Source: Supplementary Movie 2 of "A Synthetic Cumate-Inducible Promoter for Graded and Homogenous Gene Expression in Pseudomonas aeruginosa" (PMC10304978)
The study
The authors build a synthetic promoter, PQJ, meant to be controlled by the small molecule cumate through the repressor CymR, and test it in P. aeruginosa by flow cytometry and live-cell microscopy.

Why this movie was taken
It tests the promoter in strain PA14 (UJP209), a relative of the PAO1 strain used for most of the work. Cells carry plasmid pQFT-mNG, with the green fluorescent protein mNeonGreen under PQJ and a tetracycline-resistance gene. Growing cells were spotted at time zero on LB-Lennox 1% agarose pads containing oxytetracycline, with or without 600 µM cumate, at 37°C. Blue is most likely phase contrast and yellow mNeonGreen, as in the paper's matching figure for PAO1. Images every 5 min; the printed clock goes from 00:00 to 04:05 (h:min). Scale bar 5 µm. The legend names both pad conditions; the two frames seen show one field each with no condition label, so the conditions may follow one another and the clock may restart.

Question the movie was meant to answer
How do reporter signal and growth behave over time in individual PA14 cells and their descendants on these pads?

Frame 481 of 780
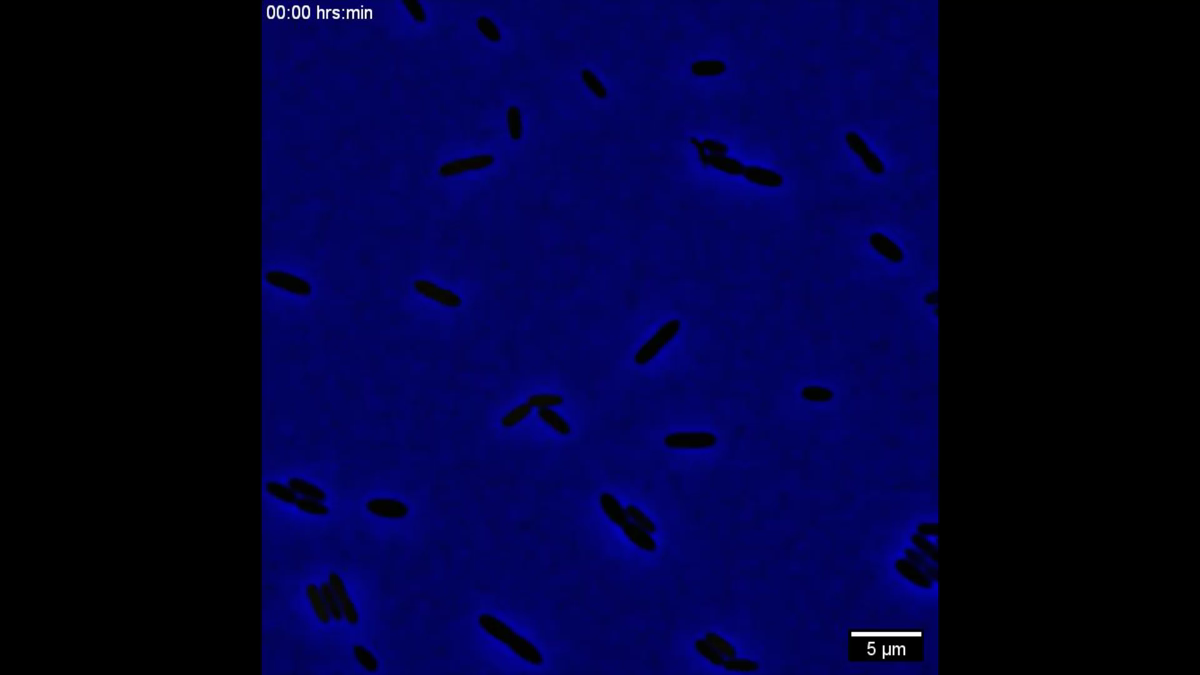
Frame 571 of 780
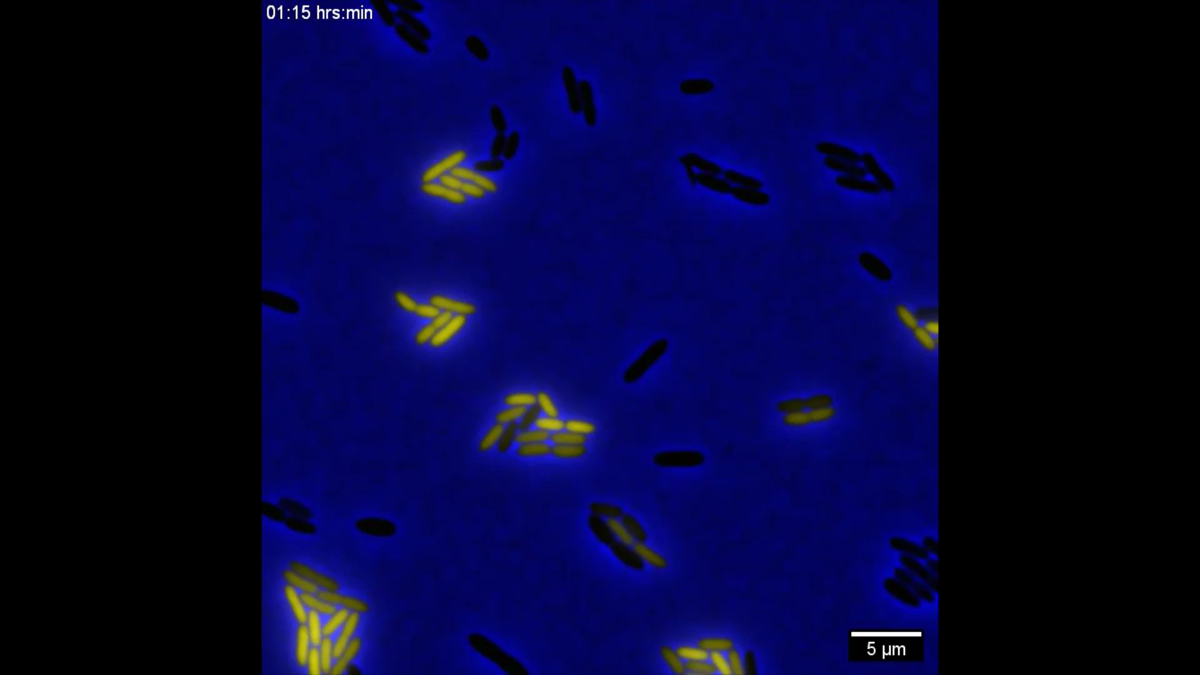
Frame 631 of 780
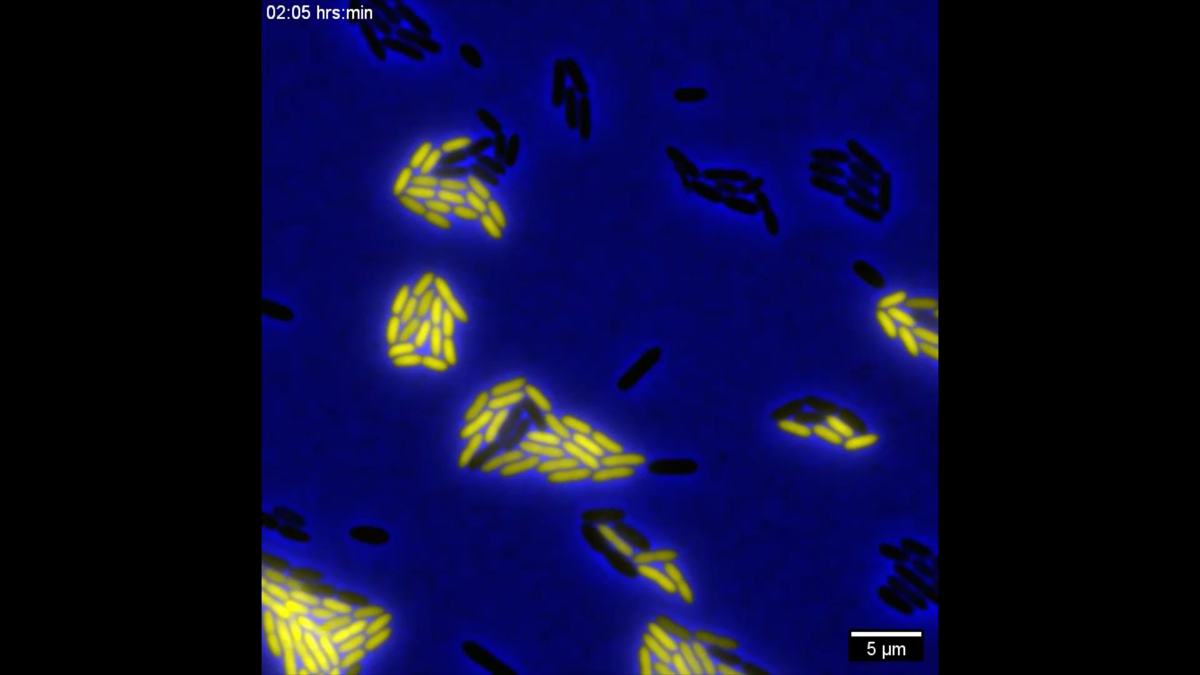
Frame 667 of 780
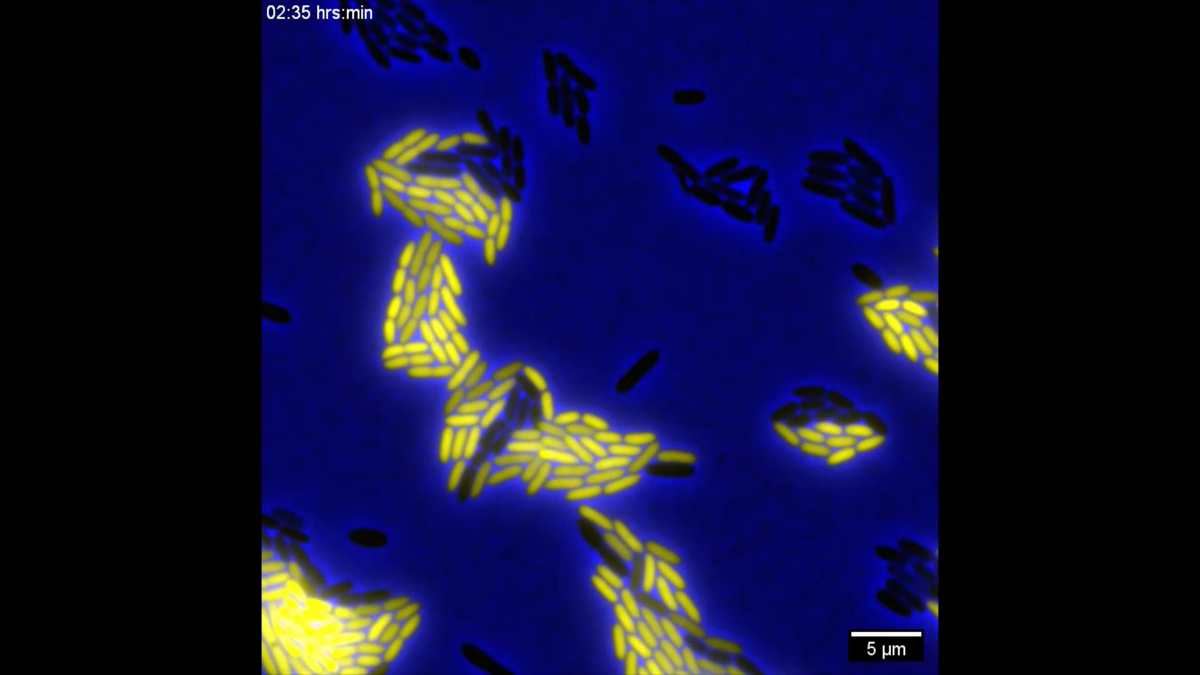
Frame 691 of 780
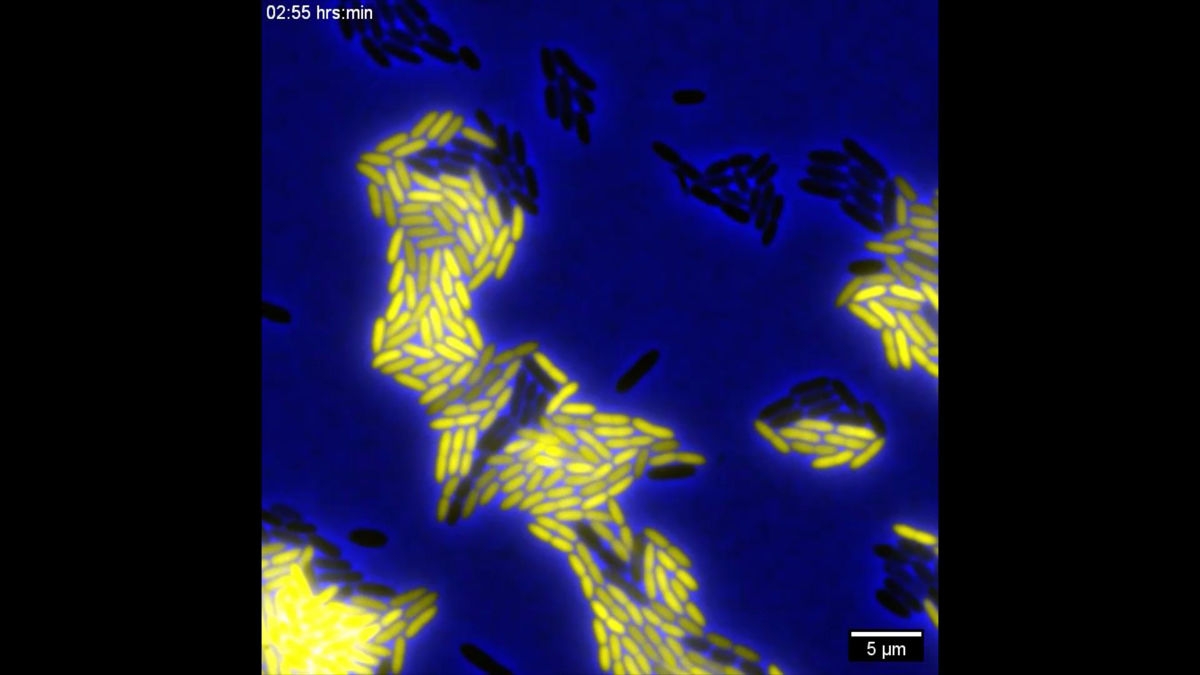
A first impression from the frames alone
Dark lineages grow for about three doublings on oxytetracycline, then nearly stop beside open pad. Seen: the top dark group reaches eight or nine cells, nearly doubles between 01:15 and 02:05, then gains only about a third in area by 02:35 and stalls by 03:15 with free space around it. Established: a stable resistance protein is diluted by growth once its gene is lost. Inference: these may be plasmid-free cells living on inherited resistance, so a cell's ancestry sets how long it survives the drug. The smooth slowdown after a set number of divisions is the notable feature.

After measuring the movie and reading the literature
Cells lacking the resistance plasmid slowly stop growing
On one antibiotic pad, two groups of non-glowing Pseudomonas cells multiplied six- to eightfold while slowing, whereas six single dark cells never grew; the authors already report this pattern and attribute it to loss of the resistance plasmid.

What cannot be tested here comes first: nobody measured plasmid content or resistance protein in these dark cells, and there is no drug-free pad. The cause is inference.

The slowdown itself is real for 2 of 2 groups the reader named, in one field. The top group grows from one cell of 1.70 um2 to 13.7 um2 by 225 min while its rate falls from about 1.2 to 0.26 doublings per hour; the right group falls from 1.34 to 0.44 by 160 min, when glare ends the measurement. Only the top group is seen to nearly stop. A packed-colony test cuts the effect back: the mask misses interior cells and creates a false slowdown in two groups without cumate. With a filled outline the late slowdown remains (top 0.30, right 0.56) but begins about 30 min later, and the doublings rise to 3.1-3.5.

"About three doublings" is not a general rule. Of 10 all-dark islands tracked, six single cells never grow, one clump speeds up first and one was lost on contact at 70 min.

The best within-pad control is one mixed island. Two daughters of one founder diverge in brightness from the first division. Between 90 and 180 min the yellow branch holds 1.75-1.79 doublings per hour while its dim sister falls from 1.33 to 0.93. Place, time and light are shared, so a pad-wide cause is unlikely up to 180 min. Yet the dim branch had about eight cells by 155 min and was still growing, which speaks against a fixed quota. That it slows later than the groups dark from the start is a hint, from one island, that timing runs from plasmid loss. In the two slowing groups time and generation are confounded, and a time-only curve fits as well as dilution.

PAO1 shows 0 dark objects against 19 in PA14 by the same measure, which fits the authors' account of plasmid instability in PA14.

The paper already has the finding. Its movie legend says non-fluorescent cells stop because they lost the plasmid, and Fig. S4a marks a cell that never divides and cells that make a few divisions before growth ceases. Dilution of inherited resistance with declining growth was shown directly in E. coli (PMC9090333). What remains new is small: rate curves for two groups and one sister-branch comparison. A useful test would tag the resistance protein and align many lineages on the division where the plasmid is lost.

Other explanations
(1) Time on the pad or slow drug build-up, not generation count: the 2 slowing groups start together, so the two are confounded; time-only fit rms 0.0126 against 0.0134 for dilution in ln area, no discrimination. Against: cultures already contained oxytetracycline and the mixed island slows later. About 0.15.
(2) Plasmid kept, reporter silent: does not predict slower growth on oxytetracycline. About 0.03.
(3) Measurement: packed groups are under-measured by the mask, confirmed on the no-cumate pad; it explains part of the early slowdown but not the late one, which the outline also shows. Explains all: about 0.03.
(4) Crowding, nutrients, light, focus: yellow half of the mixed island keeps 1.75-1.79 doublings/h to 180 min; no matching control after that. About 0.03.
(5) Cells dead or dormant before spotting: cannot be excluded for the 6 inert singles; an inert cell also occurs without cumate. Does not explain the 2 groups.

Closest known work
PMC10304978 (source, opened): same cells, same observation, same plasmid-loss reading. Left over: rate curves for 2 groups and 1 sister-branch comparison.
PMC9090333 (eLife 2022, opened at passages), nearest outside paper: E. coli with its chloramphenicol resistance gene deleted under drug; tagged resistance protein falls to background in 4-5 generations, growth declines in 5-7 generations, 62.7% stop and 37.3% recover. Same principle shown directly; differs in species, drug, engineered deletion and device.
PMC7307788 and PMC10960800 (title and opening only): phenotypic delay models; plasmid copy-number noise. Other searches gave nothing closer.

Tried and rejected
'About three doublings' as a fixed number: rejected; the count depends on the measure (2.5-3.5), 6 of 10 dark islands make none, and the dim branch of the mixed island is still growing at 0.93 doublings/h. My earlier statement that this branch 'appears to slow' after eight cells by eye is replaced by the measurement. Early slowdown from 75 min: partly mask loss. Automatic cell counts by erosion failed (n=1 for groups), counts are by eye. Mixed-island windows before 90 and after 180 min rejected (brightness split unstable; merge). Right group after 160-165 min and top group from 240 min rejected for glare. For r163c471, subtracting an assumed inert area gives 3.2-4 doublings, falling to about 0.6 doublings/h at the end, but depends on the assumption. The no-cumate pad cannot report plasmid status; its slow group r253c654 rises from about 0.4 to 0.8-0.9 doublings/h without stalling to 175 min, and r373c604 holds 0.63-0.73 but merges: slow dark-pad groups need not stall. Dilution against time-only model: no discrimination.

